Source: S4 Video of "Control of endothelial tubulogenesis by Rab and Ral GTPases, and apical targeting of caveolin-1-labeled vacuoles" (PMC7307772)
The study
The authors embed human umbilical vein endothelial cells (HUVECs) in 3D collagen type I gels, where they can assemble into tubes, and test which small GTPases and other trafficking regulators matter for making a lumen (the hollow space inside a tube).

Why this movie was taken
It is one of five real-time movies comparing where pairs of fluorescently tagged proteins are found in living cells over time. Cells carry recombinant adenoviruses. Green is GFP-RalA, a Ral GTPase linked to exocytosis. Red is given as mCherry-Cdc42, a Rho-family GTPase, in the caption title, but the caption body says mCherry-Rab11A; the body wording repeats that of another movie, so Cdc42 is more likely. No drug or siRNA is mentioned. Single two-colour panel. The caption gives 24 h in collagen and playback at 8 frames/s; frame interval and scale are not given, and no clock is visible. Large arrows mark areas to watch; small arrows mark what the authors call the developing apical (lumen-facing) membrane surface.

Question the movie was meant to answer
Where are the green and red proteins in these cells, and does either distribution change as the cells change shape over time?

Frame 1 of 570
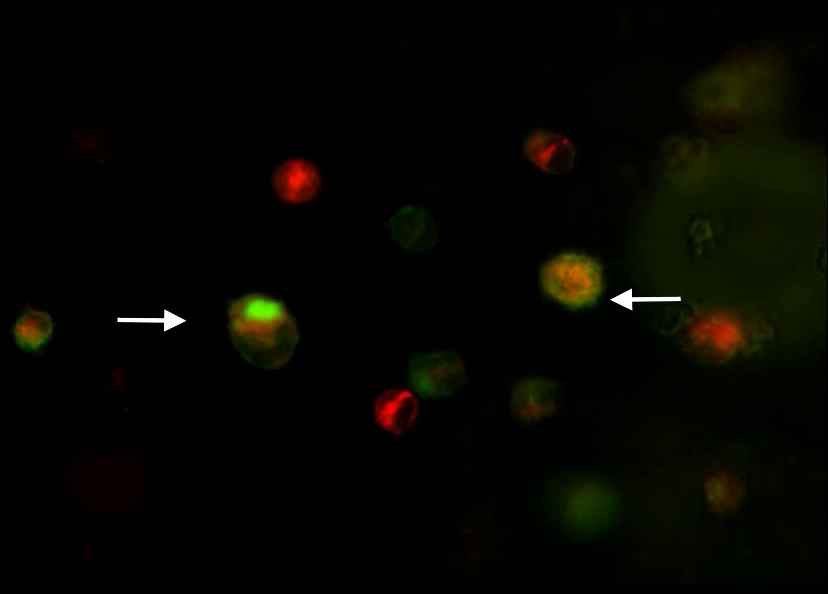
Endothelial cells suspended in collagen I build tubes by polarizing: in other work, integrin contact with matrix activates Cdc42, pinocytic vacuoles form and fuse, and vesicle traffic delivers membrane to the surface that will face the lumen. RalA, through the exocyst complex, helps dock vesicles at the plasma membrane in many cell types. Here GFP-RalA is followed beside an mCherry-tagged GTPase, probably Cdc42 (the caption also names Rab11A), to learn whether either gathers at one side as cells change shape.

At the start the HUVECs are still mostly single and rounded, without obvious tubes or long processes, so they look early in morphogenesis. The two arrowed cells differ. In the left one, GFP-RalA is concentrated in a compact mass near one pole, with the mCherry protein mainly just beneath it and a dimmer, rounded compartment filling the opposite side; that could be a vacuole or young lumen, though a nucleus is possible. In the right one, both proteins are spread through the cell, RalA reaching further toward the edge and mCherry stronger centrally, so no polarity is evident. Neighbours carry very unequal amounts of each marker, as expected from adenoviral delivery, and some mCherry-rich cells contain dark pockets, perhaps vacuoles.

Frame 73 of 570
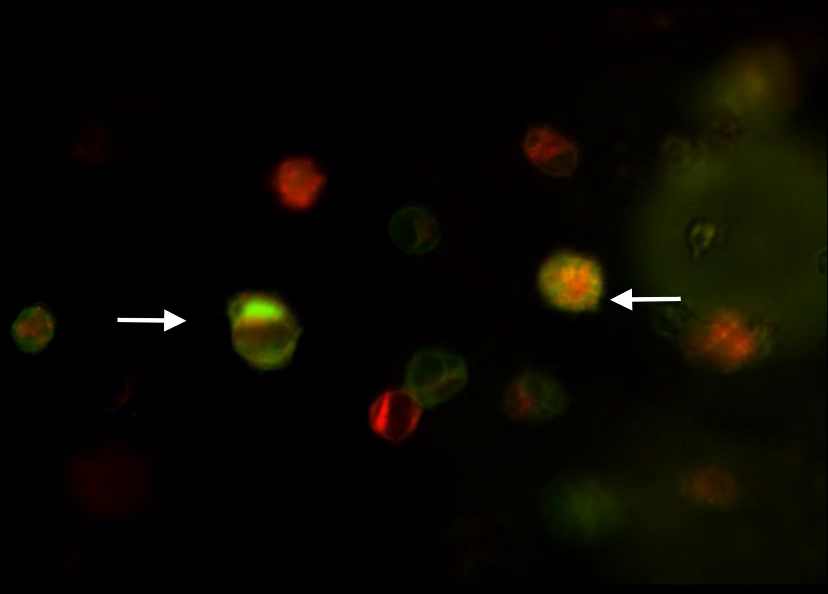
Several HUVECs now hold clearer rounded compartments outlined by the tagged GTPases, consistent with vacuoles growing or fusing into early lumens inside single cells. In the mCherry-rich cell below centre, the dark pocket widens beside a bright mCherry band, and its dim RalA-positive neighbour gains rounded spaces bounded by RalA-bearing membrane.

In the left arrowed cell, the GFP-RalA mass stays at the same pole but flattens into a cap. The rounded compartment opposite becomes better defined, with RalA along its edge and the mCherry band still between it and the cap. This favours a vacuole or young lumen over a nucleus, though a focus shift could sharpen the edge. The right arrowed cell remains unpolarized.

Expansion is not always stable: the upper mCherry-rich cell swells gradually into a smooth, rimmed sphere, then shrinks abruptly into a lumpy form. Its internal space probably collapsed or emptied, although contraction with blebbing is also possible.

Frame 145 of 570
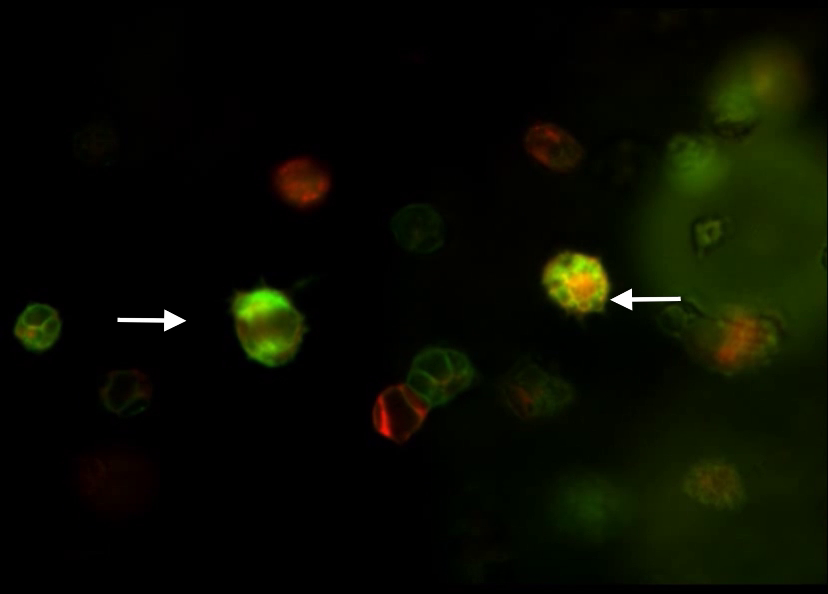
The HUVECs are now vacuolating more widely, and the right arrowed cell has joined in. Its mixed signal gradually resolves into several dark, rounded compartments near the periphery, with GFP-RalA and the mCherry protein on the membrane between them and mCherry still strongest centrally. It has many small compartments but no single lumen or clear polarity. The small cell at far left and the RalA-positive cell below centre also show several vacuoles separated by thin RalA-bearing partitions, which would have to fuse or open to make one lumen.

In the left arrowed cell, small vacuoles open beside the RalA cap and at the opposite pole, where a second RalA-rich area builds up and fine spikes form at the surface. The dim compartment is now held between the two RalA-rich areas and becomes rounder and better outlined toward the end. It could be a vacuole, but a nucleus is not excluded. RalA brightens generally, background included, so its pattern is better evidence than its intensity.

The upper mCherry-rich cell smooths, turns lumpy and rounds again, which suggests repeated contraction or vacuole turnover rather than one collapse.

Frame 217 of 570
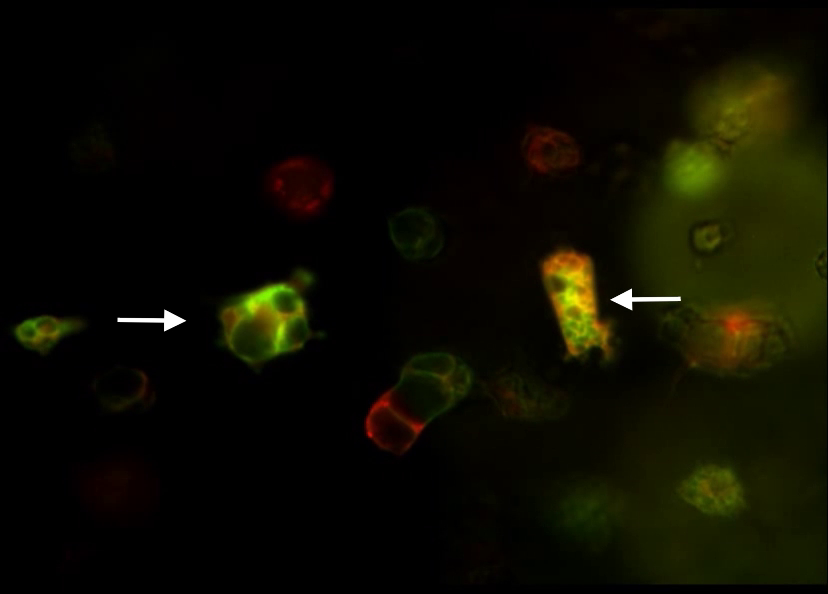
The right arrowed HUVEC now breaks symmetry and invades the matrix. mCherry becomes relatively enriched at one pole while both markers gather opposite, where a short process emerges; the cell then stretches into a column with a forked, mCherry-bearing tip. Its vacuoles spread along the extension, RalA outlining many of them, so elongation and vacuolation proceed together without a single lumen. Cdc42-driven actin protrusion is a plausible cause, if mCherry marks Cdc42. Overall channel balance shifts too, so position is the safer evidence.

In the left arrowed cell, the two RalA caps give way to several large compartments with RalA-rich partitions, making vacuoles the better reading for most, though one could still be the nucleus. In the touching pair below centre, the mCherry band thins as that cell's compartment opens, and the RalA-positive cell enlarges its own. An mCherry-rich boundary still separates them, so no shared lumen is evident. The far-left cell also elongates, its vacuoles briefly becoming indistinct before reappearing.

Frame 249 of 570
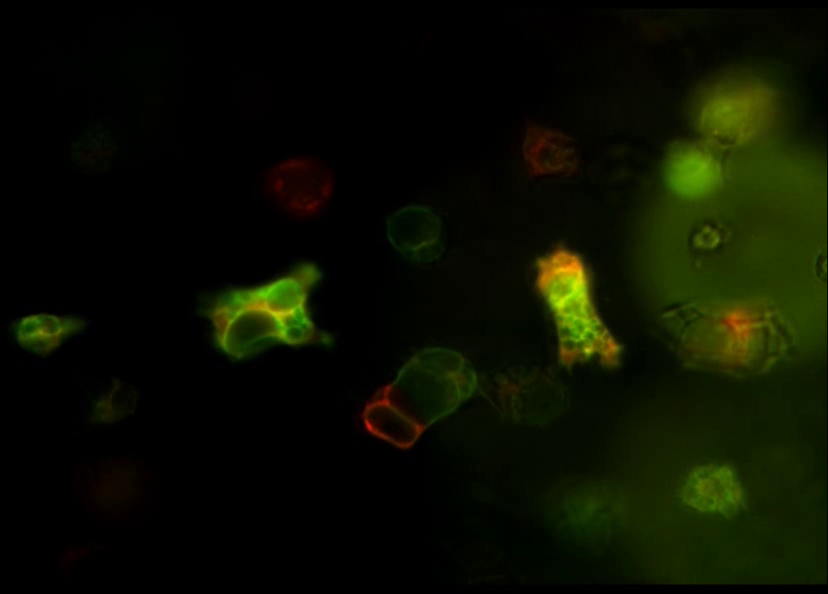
The right arrowed HUVEC now sorts its membranes along its length. After a brief sideways bulge, it narrows into a waisted column with an mCherry-rich zone at each end, while GFP-RalA outlines the closely packed vacuoles between them. The forked end spreads and the opposite end grows short spikes, so the cell appears to be pulling on matrix at both ends. If mCherry marks Cdc42, its place at these tips fits actin-driven protrusion, with RalA more tied to vacuole membrane; the markers still overlap.

The left arrowed cell changes from rounded to angular, extending corners into the gel as its upper compartment enlarges. The RalA-lined partitions persist alongside small vacuoles, so no common lumen has opened.

In the touching pair, the mCherry-rich cell's compartment flattens while its RalA-positive neighbour swells, perhaps compressing it across the intact boundary. The small hollow cell below the far-left one loses its round outline and becomes angular, with part of its space still outlined, so it is changing shape and may be losing volume rather than simply emptying.

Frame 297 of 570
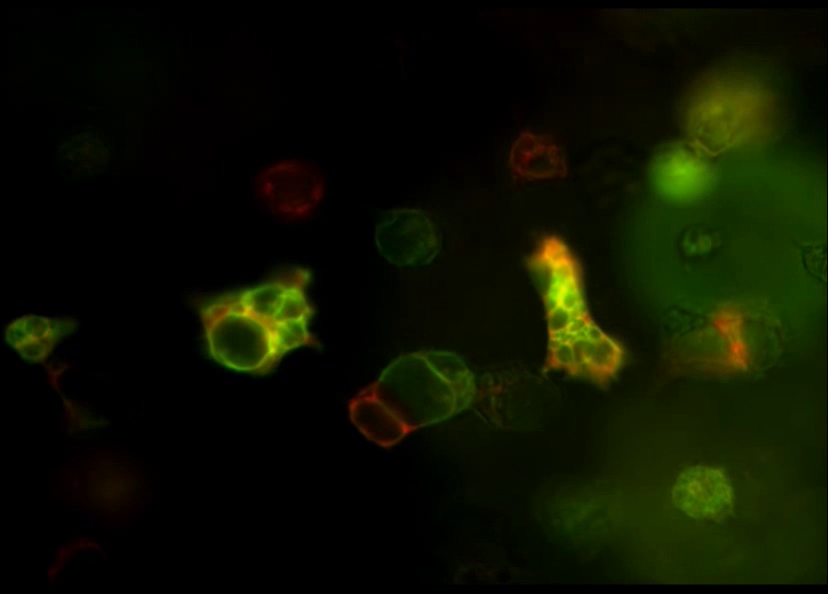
The HUVECs keep remodelling vacuoles while probing the matrix. In the left arrowed cell, the largest compartment rounds up early and stays open behind a continuous GFP-RalA rim, suggesting it is filling or fusing with neighbours. The rest of the cell is rearranged into several smaller spaces, and mCherry is most evident at the corners and junctions between compartments.

The right arrowed cell tapers to one mCherry-rich tip while its opposite end widens into a foot. Larger vacuoles appear in that foot, so mCherry-rich ends are not kept free of vacuoles. mCherry remains relatively enriched at both ends, with RalA along the vacuole partitions between.

The small cell below the far-left one spends its hollow space as it moves: the hollow body first stretches toward that neighbour, then draws out into a thin mCherry-bearing process with little space left inside. The process ends at the edge of the far-left cell, so contact is likely though not proved. Beyond the right arrowed cell, an mCherry band sharpens across a neighbour between two dimmer spaces, perhaps a wall between compartments. The touching pair keeps its boundary.

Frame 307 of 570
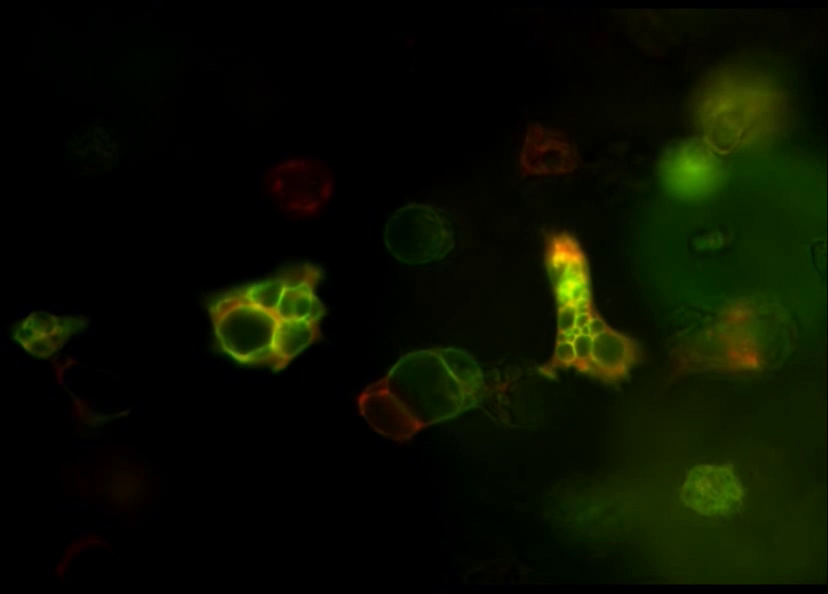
Vacuole membranes are consolidating into fewer, larger spaces. In the right arrowed HUVEC, a compartment in the foot's outer corner gradually rounds up and becomes the cell's largest, while its neighbours form a tight, foam-like cluster with GFP-RalA along the shared walls. Fusion or fluid filling could explain this, though no single wall is clearly seen to break. The upper shaft narrows and holds dense RalA signal with fewer distinct vacuoles, and mCherry stays enriched at the tip and outer foot. The foot also extends a short spike, so protrusion continues as the vacuoles enlarge.

The left arrowed cell opens a second large compartment beside its dominant one, but a RalA-rich partition still divides them; merging across it would be a step toward one lumen.

In the neighbour beyond the right arrowed cell, the mCherry band stays intact at first and then breaks in its middle within a few frames, leaving a brighter patch along the lower edge and a faint one opposite. A wall between two spaces could be opening, or a band of cortical or membrane protein could be dispersing; a small focus change at the same moment keeps both open. The touching pair remains divided.

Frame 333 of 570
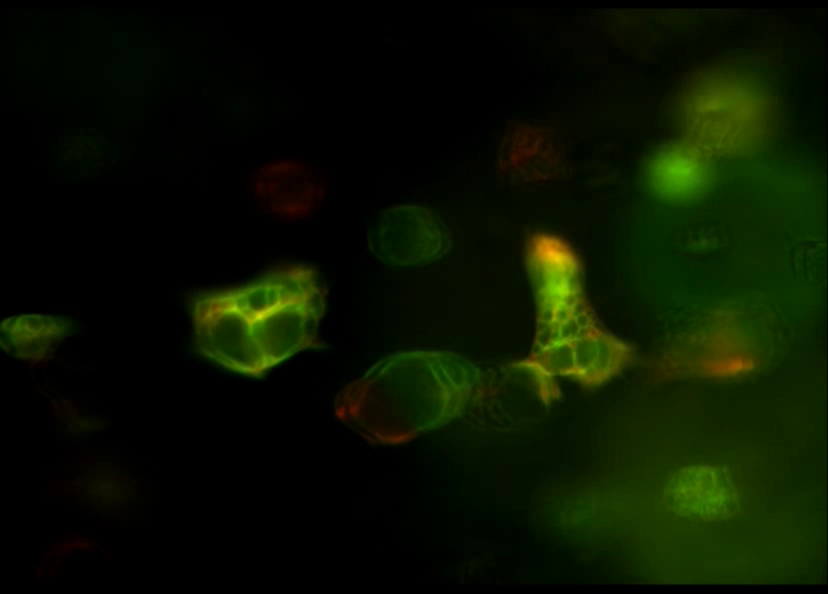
Walls between compartments are opening, inside one HUVEC and probably between two. In the touching pair, the straight mCherry-rich boundary first widens and blurs, then is lost across its middle, leaving a short hook at one edge, and finally draws back to the outer wall as mCherry patches. One space remains, with mCherry-rich membrane at one end and GFP-RalA-rich membrane at the other. This suggests that the two cells' compartments have joined into a shared lumen, although the boundary could have tilted out of view; a field shift comes only after the wall has gone.

In the right arrowed cell, the wall between two small vacuoles in the foot disappears within a few frames, and the joined space spreads beneath the foam into a broad oval that outgrows the outer compartment. The speed favours fusion over slow filling. RalA lines the new space and the small vacuoles above it. The oval then flattens and narrows; the additional walls at the end are shifted, overlapping images of the one wall beside it. The foot's side process lengthens, while mCherry stays enriched at the opposite tip.

In the left arrowed cell, the second compartment expands until it nearly matches its neighbour, and the smaller spaces are crowded aside. One RalA-rich partition still separates them. In the neighbour beyond the right arrowed cell, mCherry is left mainly as a streak along the lower edge.

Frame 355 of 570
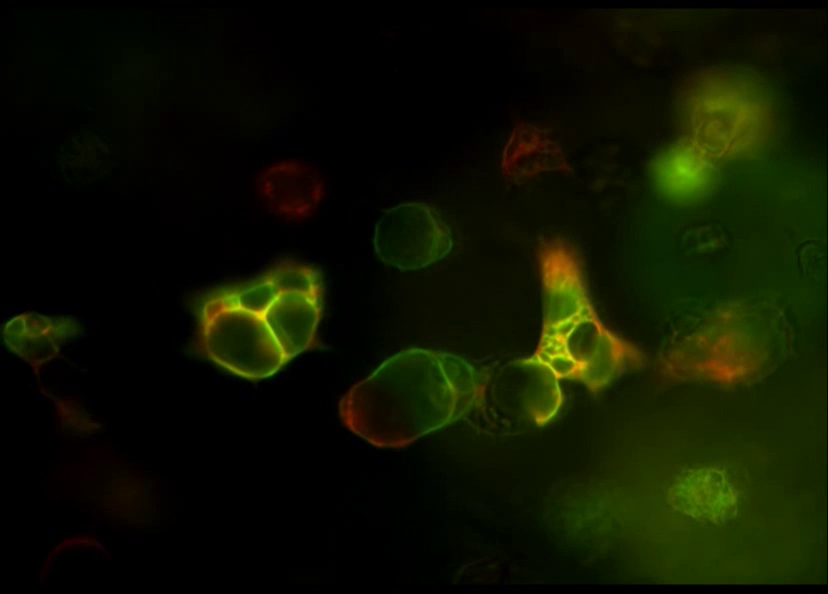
The right arrowed HUVEC redistributes its internal space rather than keeping its gains. The foot's broad oval shrinks back behind partitions, while a new dark vacuole swells beside the foam, its wall bearing GFP-RalA and some mCherry. The smooth, dimly RalA-filled oval next to it may be another vacuole or the nucleus. mCherry at the opposite tip turns more diffuse, perhaps partly through focus.

The foot's pointed process broadens steadily into a RalA-rich crescent that caps a round space in the weakly labelled neighbour. That neighbour's thin outline runs on from the crescent's lower tip, so the arrowed cell seems to be spreading over, or helping to enclose, a space that the neighbour bounds on its other side. A vacuole inflating inside the process is a less likely alternative.

In the left arrowed cell, both large compartments round up against their intact RalA-rich partition, and the smaller spaces above become rounder too.

In the touching pair, the lost boundary does not reappear even with sharp outer walls, which supports a shared space. A curved RalA-bearing wall, far from the old boundary, still cuts off a small compartment at the RalA-rich cell's outer end. The far-left cell opens a larger compartment on the side where the small stretched cell's thread is attached.

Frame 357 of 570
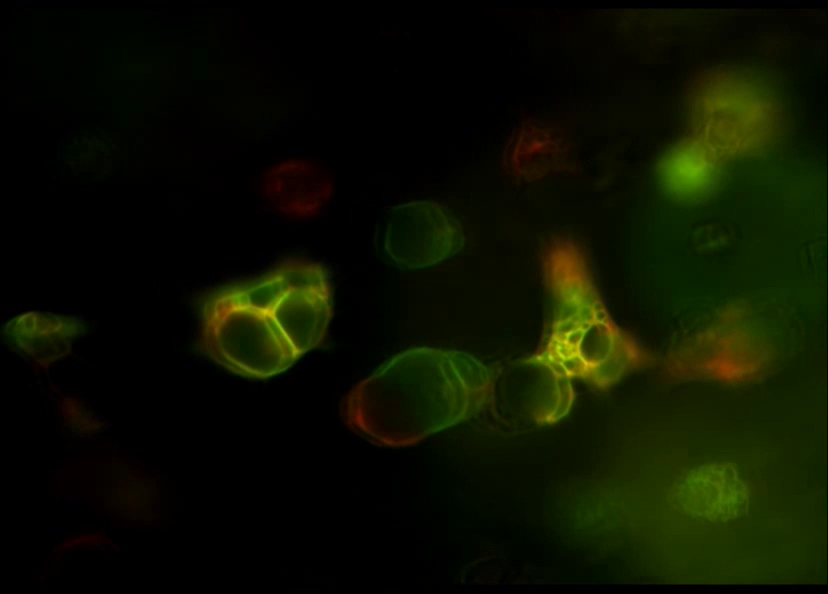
The HUVECs keep the same internal organization over this very short interval, with no convincing fusion, collapse or new protrusion. In the left arrowed cell, the RalA-rich partition between the two large compartments seems to split into parallel lines. Walls double in the same direction in the touching pair and in the RalA crescent, and the whole field shifts with them, so this is displaced, overlapping images rather than membranes separating. The partition is probably still intact.

The right arrowed cell may differ slightly: small RalA-lined vacuoles become visible higher in the shaft, where the signal had looked smooth, and the dark vacuole's rim looks more complete. A change of focal plane could reveal vacuoles already there, so new vacuole formation cannot be claimed. mCherry stays relatively enriched at the tip and side of the foot, with RalA strongest on the foam walls. The extra contours in the touching pair do not show whether its space is shared.

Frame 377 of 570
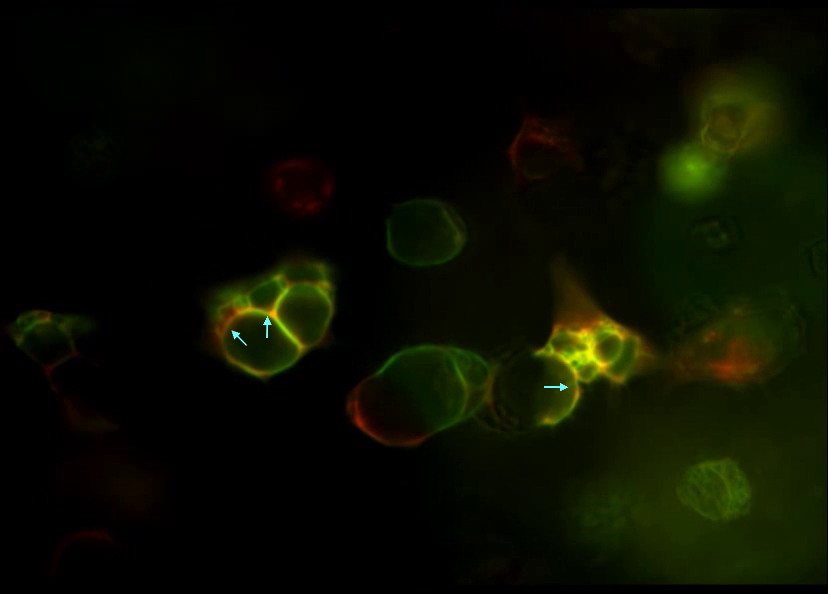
The right arrowed HUVEC withdraws its vacuolated body from the shaft and packs it into the foot. The shaft steadily narrows and dims to a tapered, mCherry-tinged process, while the small vacuoles move down into a broader, brighter cluster with GFP-RalA and mCherry overlapping on its walls. Cortical contraction could drive this, though part of the shaft may be leaving focus. The dark vacuole shrinks modestly, so gains are still being redistributed.

The small arrows now mark the inner wall of the RalA crescent as developing apical membrane. That is the authors' reading, and it fits a lumen bounded by this cell on one side and by the weakly labelled neighbour, whose faint outline meets the crescent's lower tip, on the other. The space widens slightly behind a thin wall carrying both markers.

In the left arrowed cell, arrows mark the large compartment's wall facing the smaller vacuoles, where mCherry joins RalA, perhaps as vesicles deliver membrane there. The free wall opposite carries a similar mix, so the markers are not yet sorted between the two sides. The partition is single and intact.

The touching pair keeps one large space with no wall at the old boundary. The curved RalA-bearing wall inside it lies at the RalA-rich cell's far end and encloses only a small separate compartment, so it does not argue against a shared lumen.

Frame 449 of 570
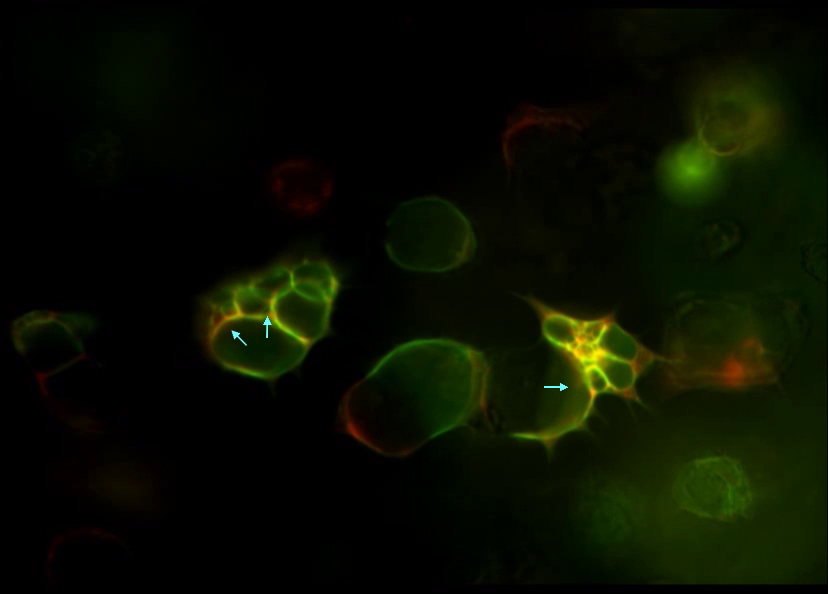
The right arrowed HUVEC finishes retracting its shaft early, then steadily re-anchors as a star-shaped cell. A new pointed process grows near the old shaft base and spikes form around the body. mCherry-rich, RalA-bearing membrane condenses centrally while larger vacuoles open around it, so membrane may be trafficking through this hub.

The arrowed crescent's space widens as its wall is pulled outward and its lower tip extends along the weakly labelled neighbour's border. Dim signal with a straight edge spans the two horns, as if a thin sheet of the arrowed cell covers its part of the space while the neighbour closes the rest. That fits a lumen shared between cells better than a closed vacuole.

In the touching pair, the curved inner wall holds its place at first, then moves outward late in the interval until it lies against the far border, so the small end compartment is squeezed out or absorbed and one dominant space remains. RalA and mCherry still favour opposite ends, as expected if each cell lines its own part of a shared lumen; overlapping cells remain possible.

The left arrowed cell's largest compartment flattens as small vacuoles enlarge along its mCherry- and RalA-bearing arrowed wall. Its membranes are also sorting: mCherry stays strong relative to RalA on the arrowed wall but falls to about half on the free wall opposite. The small vacuoles could be feeding membrane to it, but no fusion is visible and the main partition persists.

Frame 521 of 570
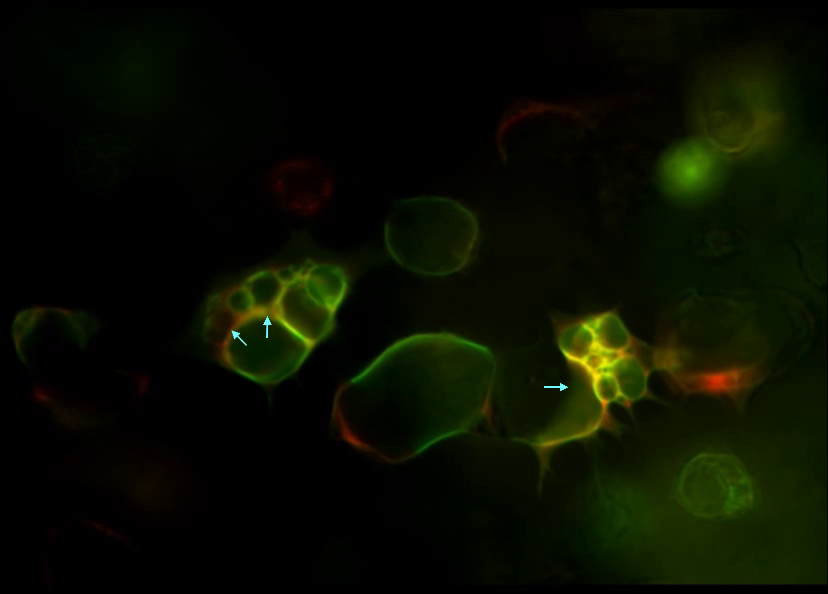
The right arrowed HUVEC keeps testing its anchorage while its vacuoles round up against the mCherry- and RalA-rich hub. Its side process extends toward the mCherry-bearing neighbour, briefly brightens at the end, then becomes broad and diffuse; contact is uncertain. The process at the old shaft base thins and is almost gone by the end, so that anchor probably released. Meanwhile the crescent's lower spike lengthens steadily into the gel. The crescent's tip meets the thin border of the weakly labelled neighbour, which is pressed into a narrow wedge beside the touching pair. The arrowed wall, with both markers on it, therefore still lines a space that is closed by other cells.

The touching pair keeps one dominant, larger space with angular corners, as if its wall were under tension. RalA lines the upper wall and mCherry the opposite pole, and a wall still separates this space from the one under the crescent.

In the left arrowed cell, the largest compartment rounds up again, reversing its flattening. mCherry now slightly exceeds RalA along its arrowed wall, while on the free wall opposite it is only about 0.4 of RalA, so the compartment's two sides have become distinct. The main RalA-rich partition remains, so the compartments have not merged. Faint RalA-bearing extensions also begin to reach from this cell toward the hollow RalA-lined sphere and the mCherry-rich cell above.

